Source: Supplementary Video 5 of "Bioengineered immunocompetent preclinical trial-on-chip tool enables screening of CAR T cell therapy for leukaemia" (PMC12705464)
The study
The authors build a microfluidic chip modelling human leukaemia bone marrow, with human vascular, stromal and bone marrow immune cells and leukaemia cells in fibrin gel. They infuse CAR T cells (T cells engineered to recognise CD19) into the vessels through the chip's centre and follow them by live imaging.

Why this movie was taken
It follows CAR T cells made from a patient with leukaemia; a companion movie uses healthy-donor cells. By the caption, green is vessel (HUVECs expressing VE-CAD-GFP), yellow (orange in these frames) is leukaemia cells (CD19-expressing K562-meso-19-mCherry), and red is CAR T cells (DiD dye; the main text instead says mCherry). One merged view, displayed as 3D confocal imaging, 20× objective. Stated timing is 5 min per frame within 14 h, but the file has 193 frames, so exact timing is uncertain. Time since CAR T infusion is not stated for this movie. No clock or scale bar; the thin pale lines are unexplained.

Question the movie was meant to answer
How do patient-derived CAR T cells behave over time relative to the vessels and leukaemia cells, and does either of those change?

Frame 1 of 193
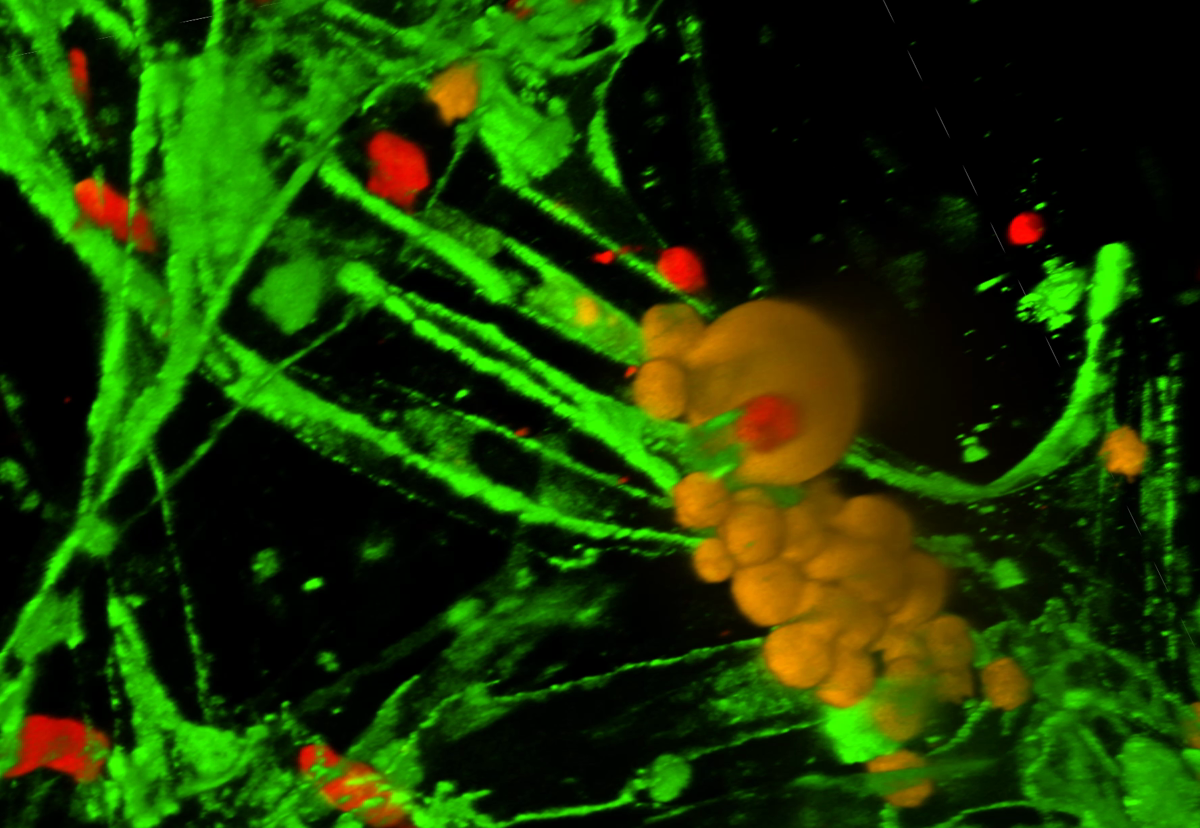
This chip rebuilds a leukaemic marrow niche: endothelial cells form vessels through fibrin, stromal and immune cells (unlabelled here) support them, and CD19-bearing K562 cells stand in for the leukaemia. CAR T cells infused into the vessels must adhere to endothelium, cross it and crawl through the matrix until their receptor binds CD19. In other work, that contact builds an immune synapse, delivers perforin and granzymes, and triggers cytokine release and division. The movie tests how well a patient's own T cells, which can be impaired by disease or prior treatment, carry out this search and attack.

At the outset the leukaemia is largely intact, with several dozen smooth, rounded cells packed into a clump against the endothelial strands and a few lying apart. VE-cadherin-GFP outlines a continuous branched network, although scattered fragments suggest some endothelial debris. CAR T cells are sparse: several lie along or within the vessels, some elongated as if confined or crawling, while others are round. One overlaps a hugely swollen leukaemia cell beside the clump. That target may be ballooning as its membrane fails, or may simply be a giant polyploid K562 cell; a single projected view proves neither contact nor killing.

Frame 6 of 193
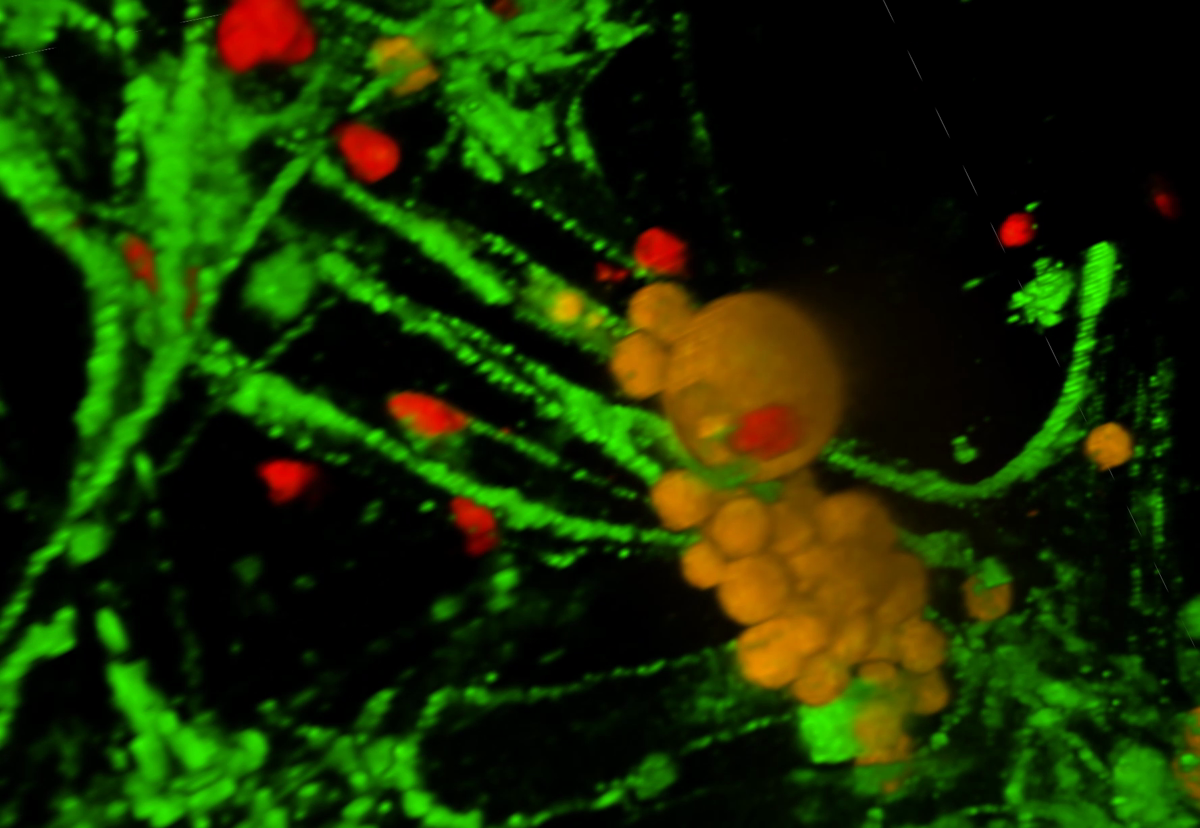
The CAR T cells are searching, and they divide into movers and stayers. One cell that appears beside the main vessel trunk probably crawls out along the gap between two endothelial strands toward the leukaemia, rapidly at first and then more slowly as it elongates. A smaller neighbour probably crosses the lower strand, and others enter or leave the view. These changing shapes and varied directions suggest amoeboid crawling, driven by actin and probably guided by adhesion and chemokines, rather than passive drift. The projected view cannot show whether the cells are inside the vessels or in the fibrin.

The CAR T cells beside the clump and over the giant leukaemia cell stay put, as expected of cells held by CD19, though trapping is possible. That giant cell neither bursts nor visibly swells further, which weakens the idea of imminent lysis. The clump remains intact, so no killing is evident. The vessels keep their layout; their beaded look largely reflects coarser imaging after the first frame, not VE-cadherin junctions breaking.

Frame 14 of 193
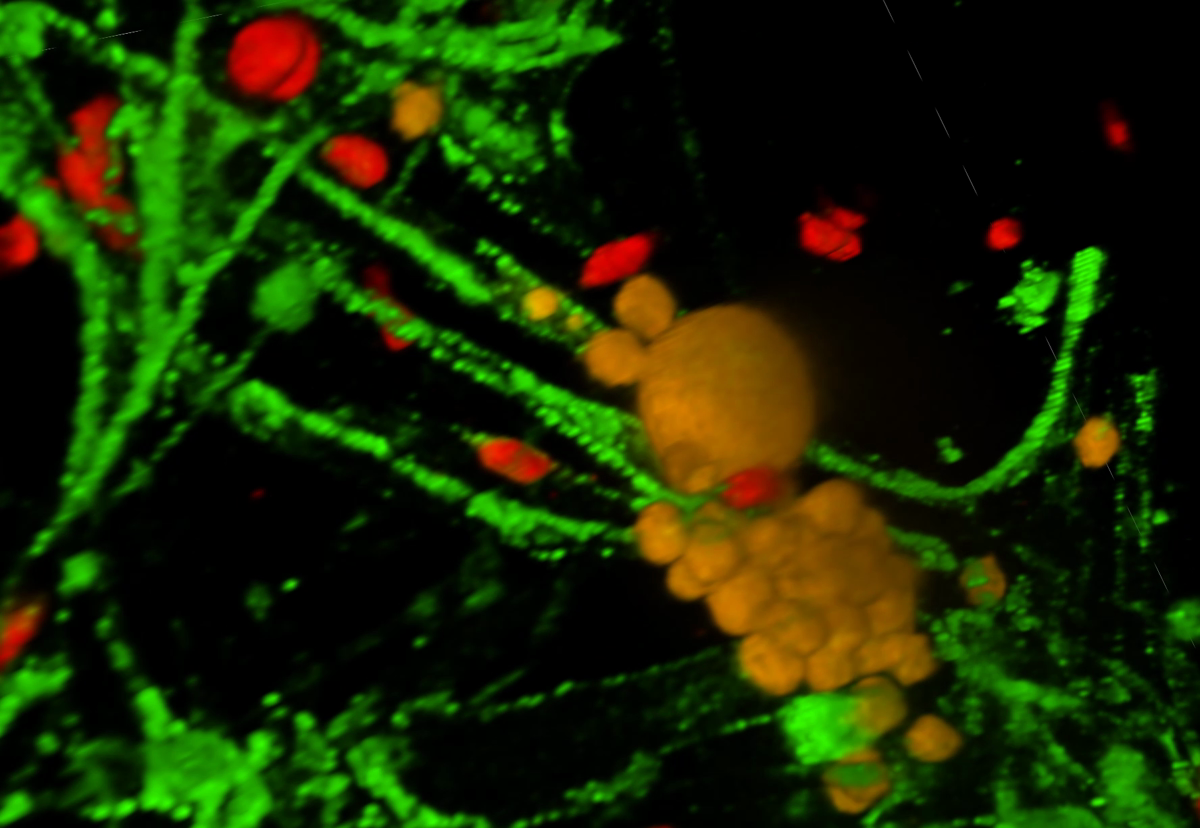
The CAR T cells are still mostly scanning, and even entry into the fibrin is reversible. Two cross the open matrix below the lower endothelial strand early in this interval. One runs straight to the lower endothelial web and leaves the view. The other slips out where that strand forks from the main trunk, folds in the open matrix, and within about two frames is stretched back through the fork and returns along the trunk. A smaller cell below the lower strand also turns back across it, passes the slower elongated cell and continues to the middle strand, away from the clump, while the elongated cell keeps advancing slowly toward the leukaemia. Another appears near the curved strand and crosses the open area toward the giant leukaemia cell in steps. These mixed directions fit exploratory crawling better than one shared chemokine gradient. The projection cannot show whether the fork cell truly crossed the vessel wall.

The "stayers" need qualifying: the one over the giant cell shifts to its junction with the clump, and the one beside it elongates. They may be probing through short-lived contacts, although tissue movement contributes. One leukaemia cell now sits apart at the clump's lower edge, but the giant keeps its size and no cell visibly bursts. The vessel layout also holds.

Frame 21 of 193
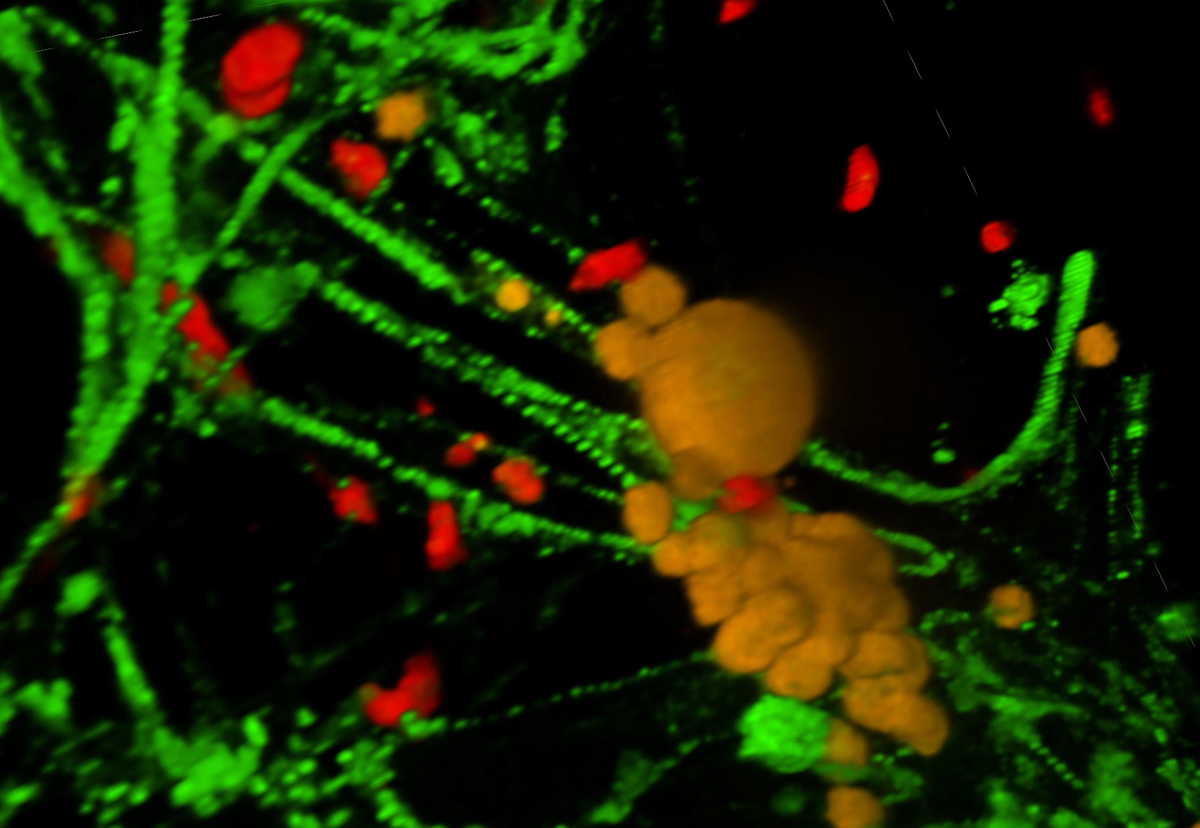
CAR T cells are now leaving the main vessel trunk in succession, all at the fork already used by the cell that went out and back. The first of this run slips out as a large elongated body, enters the fibrin quickly, then bends and slows as it nears the endothelial web below. A second, smaller and ragged, squeezes out behind it, and a third now lies at the fork. Successive exits at one spot suggest a permissive site, perhaps looser junctions, local adhesion signals or a matrix track left by the first cell; in other endothelium, uneven ICAM-1 sets where such hotspots form (PMC9827561). The projection cannot prove true transmigration. The VE-cadherin network shows no lasting breach.

The cell that had turned back reverses again and recrosses the lower strand, while another nears the giant leukaemia cell and then veers away, so search still outweighs capture. The previously advancing elongated cell has stalled, rounded and left fragments, perhaps dying or shedding membrane. The leukaemia clump stretches and regains its outlying cell, with no clear killing.

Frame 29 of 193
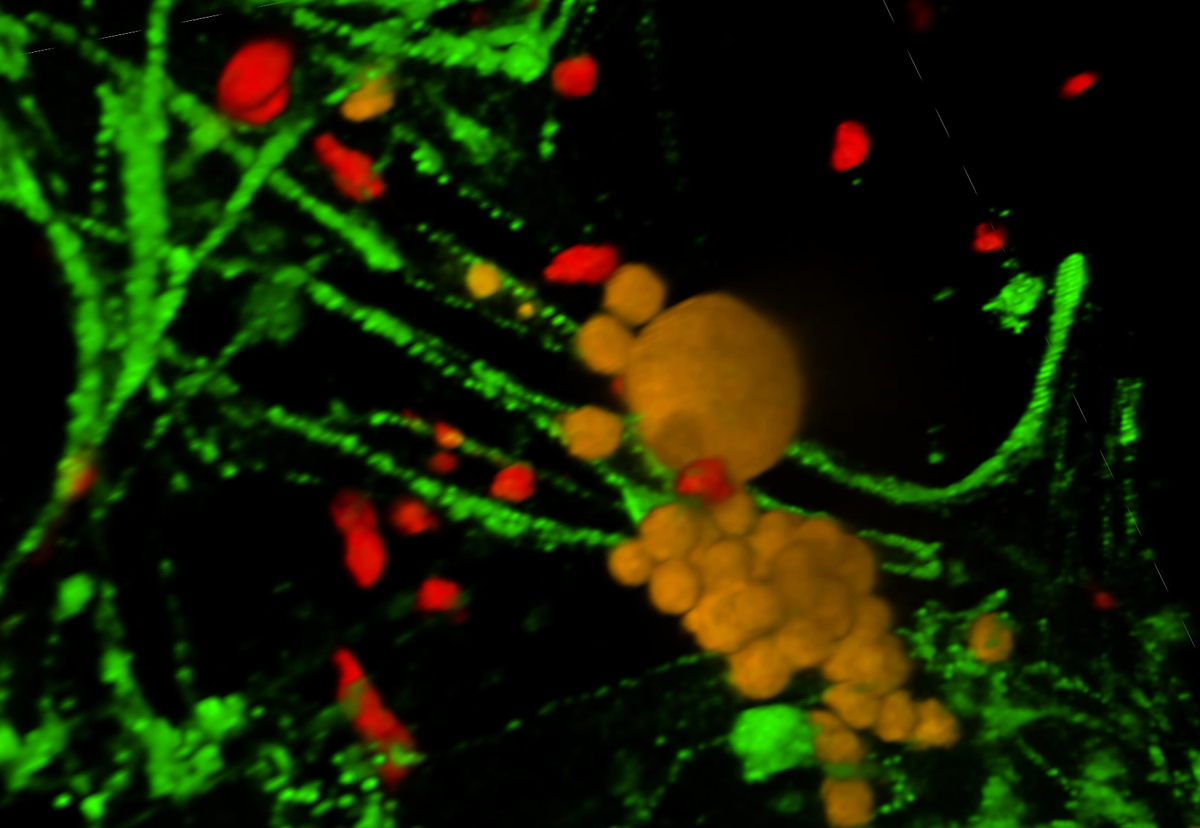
The CAR T cells continue to search, and leaving the vessel does not commit them to the leukaemia. The third cell clears the fork, lengthens as it crosses the open matrix quickly, then narrows and slows at the lower endothelial web. The first cell to exit reverses there, meets the twice-turned cell in a brief V-shaped contact, and probably it is the one that then crawls back toward the lower strand while the other stays as a compact body; the two overlap too closely to be certain. The second, ragged cell trails fragments and then pulls itself together under the strand. Its irregular shape was probably adhesive crawling or membrane shedding rather than death. The fork is now empty, so the exits came as a burst; it remains unclear whether this site is especially permissive.

The CAR T cell at the giant's junction holds its place, fitting a longer contact, yet the giant keeps its size. A second DiD signal, mostly hidden, now shows in the cleft between the giant and one of its small companions. The clump loosens into distinct spheres and one cell shifts up beside the giant, suggesting weaker cohesion or matrix movement. A lone leukaemia cell by the curved strand disappears without a CAR T cell visibly attached, so drift out of the imaged volume is as likely as killing.

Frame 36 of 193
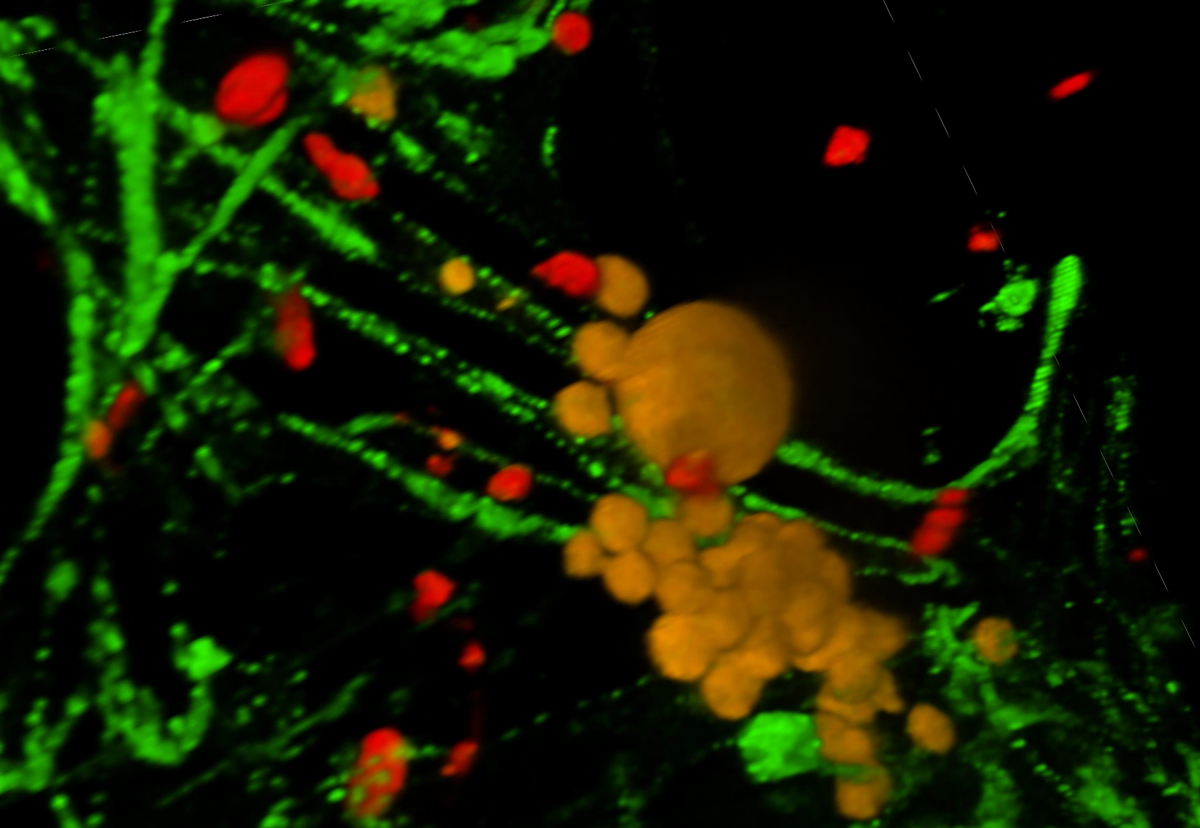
The CAR T cells keep patrolling in both directions between vessel and matrix. The first cell to leave the fork recrosses the lower strand and nears the middle strand, slowing and shortening, so its exit was reversible. The third instead draws in its long body and settles, compact, over the lower endothelial web. A newcomer appears in the open matrix beyond the giant leukaemia cell, travels quickly past it and reaches the curved strand in only a few frames. Its steady course and changing two-lobed shape suggest active crawling, though projection cannot show whether it crosses the strand.

The second, ragged cell slides past its compact neighbour below the lower strand and stretches toward the web as linked beads, then shows as separate pieces. It may be squeezing through tight fibrin and shedding membrane, or breaking up, so fragility remains possible. Another elongates along the main trunk.

The CAR T cell at the giant's junction stays, but the giant does not shrink. One leukaemia cell again lies apart from the clump, more consistent with loose cohesion than killing.

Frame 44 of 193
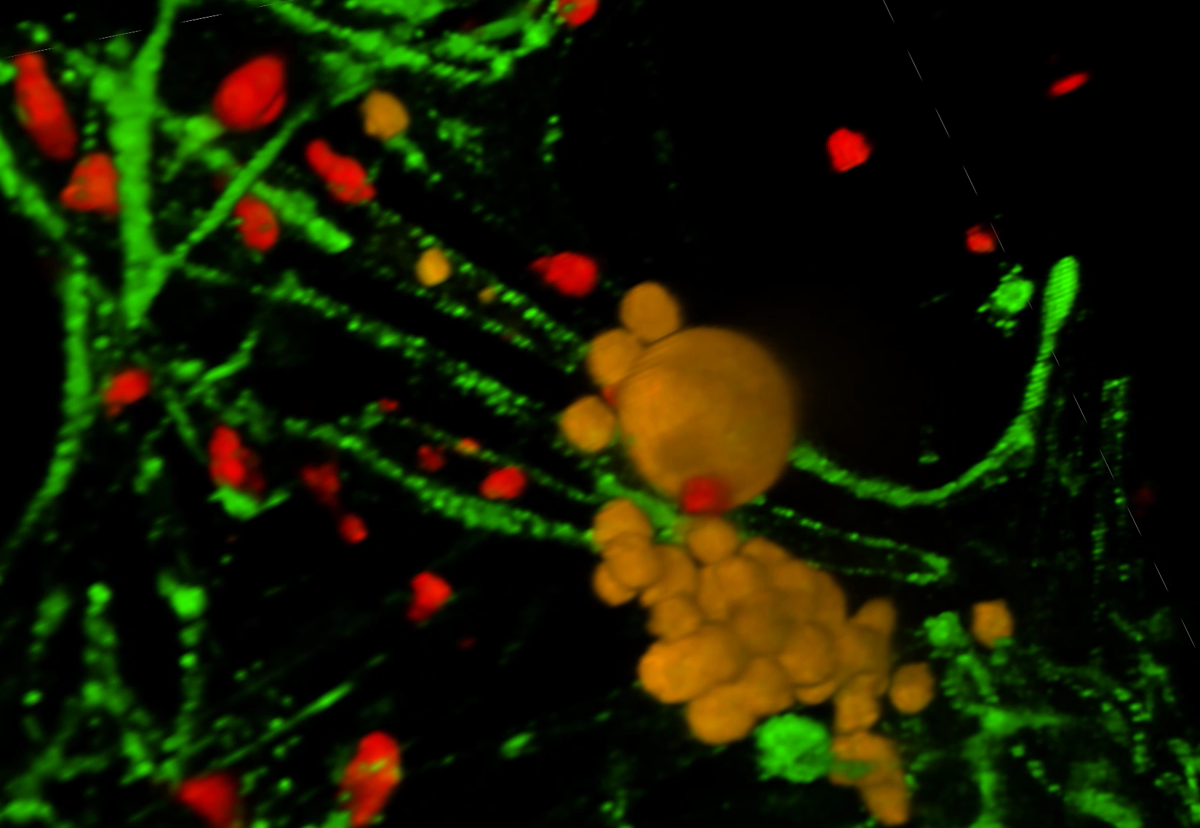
The CAR T cells are arriving in a second burst at the fork, which strengthens the idea of a favoured route there. One cell slips past the trunk base as a long body and within a frame is below the fork, while a neighbour lingers there and rounds up. Two more appear beside the trunk, so supply continues. The first cell to exit keeps going back: it squeezes quickly through the middle strand in an hourglass shape, then slows and shortens under the trunk's side branch.

The newcomer at the curved strand runs along the clump's edge, pauses briefly by the outlying leukaemia cell, and is gone soon after; that cell survives. Another CAR T cell loses its leukaemia neighbour, which shifts toward the giant. Contact alone therefore does not ensure arrest, perhaps because CD19 engagement is too weak or brief.

The "fragmenting" small cell apparently turns back as a two-lobed body and crawls toward the lower strand, so breakup now looks unlikely. The cell at the giant's junction stays, without visible killing.

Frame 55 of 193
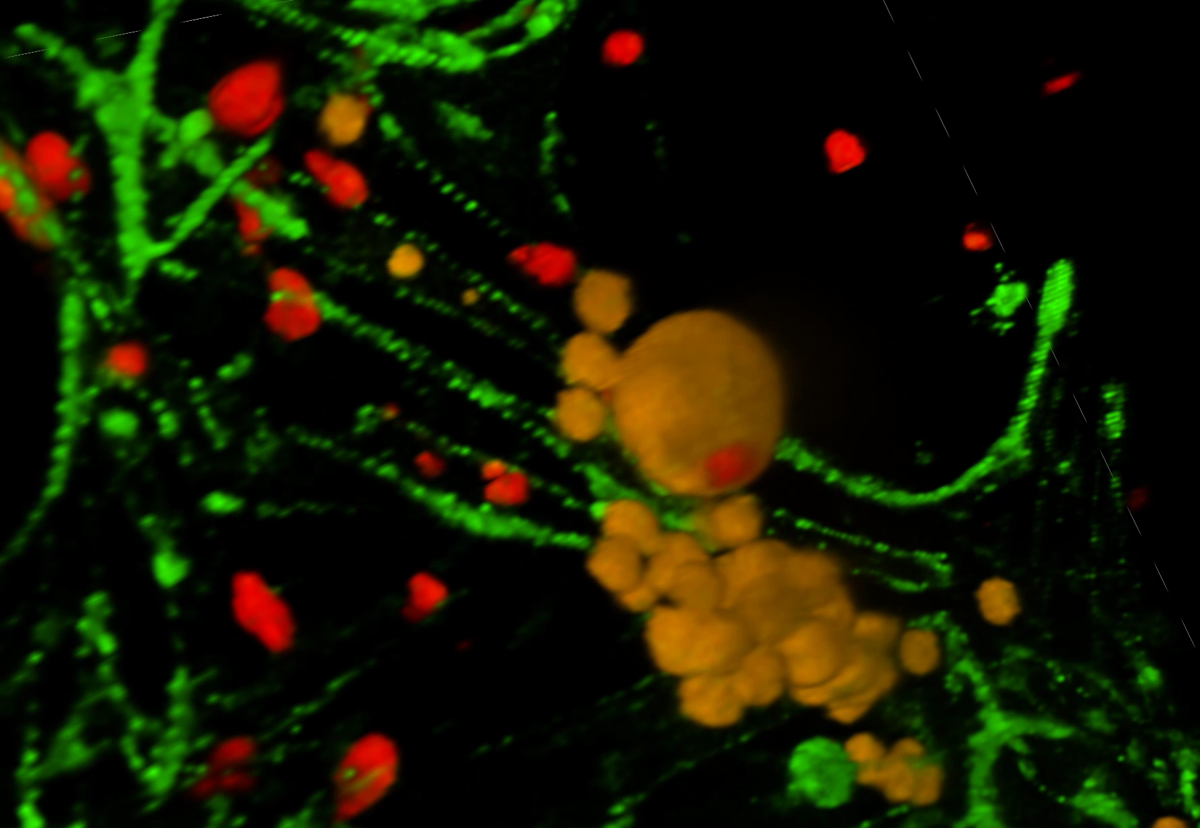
The CAR T cells keep using the fork as a route into the fibrin. The cell just below it runs quickly down toward the lower endothelial web and is soon gone; a later one appears at the fork and covers nearly the same path within about two frames. Such repetition fits a low-resistance matrix track, though projection hides the exact exit. Another cell apparently crosses behind the trunk, passes a resident cell under the side branch, reaches the middle strand, slows and turns back toward the fork. The small two-lobed cell crosses the lower and middle strands without breaking up, so it is probably alive and squeezing through tight spaces.

The side branch loses its far end and short strands near the fork become beaded, suggesting local endothelial retraction or junction remodelling while the wider network holds.

The clump's lower tail separates into a group of small spheres. These could be dying, blebbing cells, but no CAR T cell touches them, so loosening is equally possible. The giant cell persists, with its CAR T cell now overlying its edge.

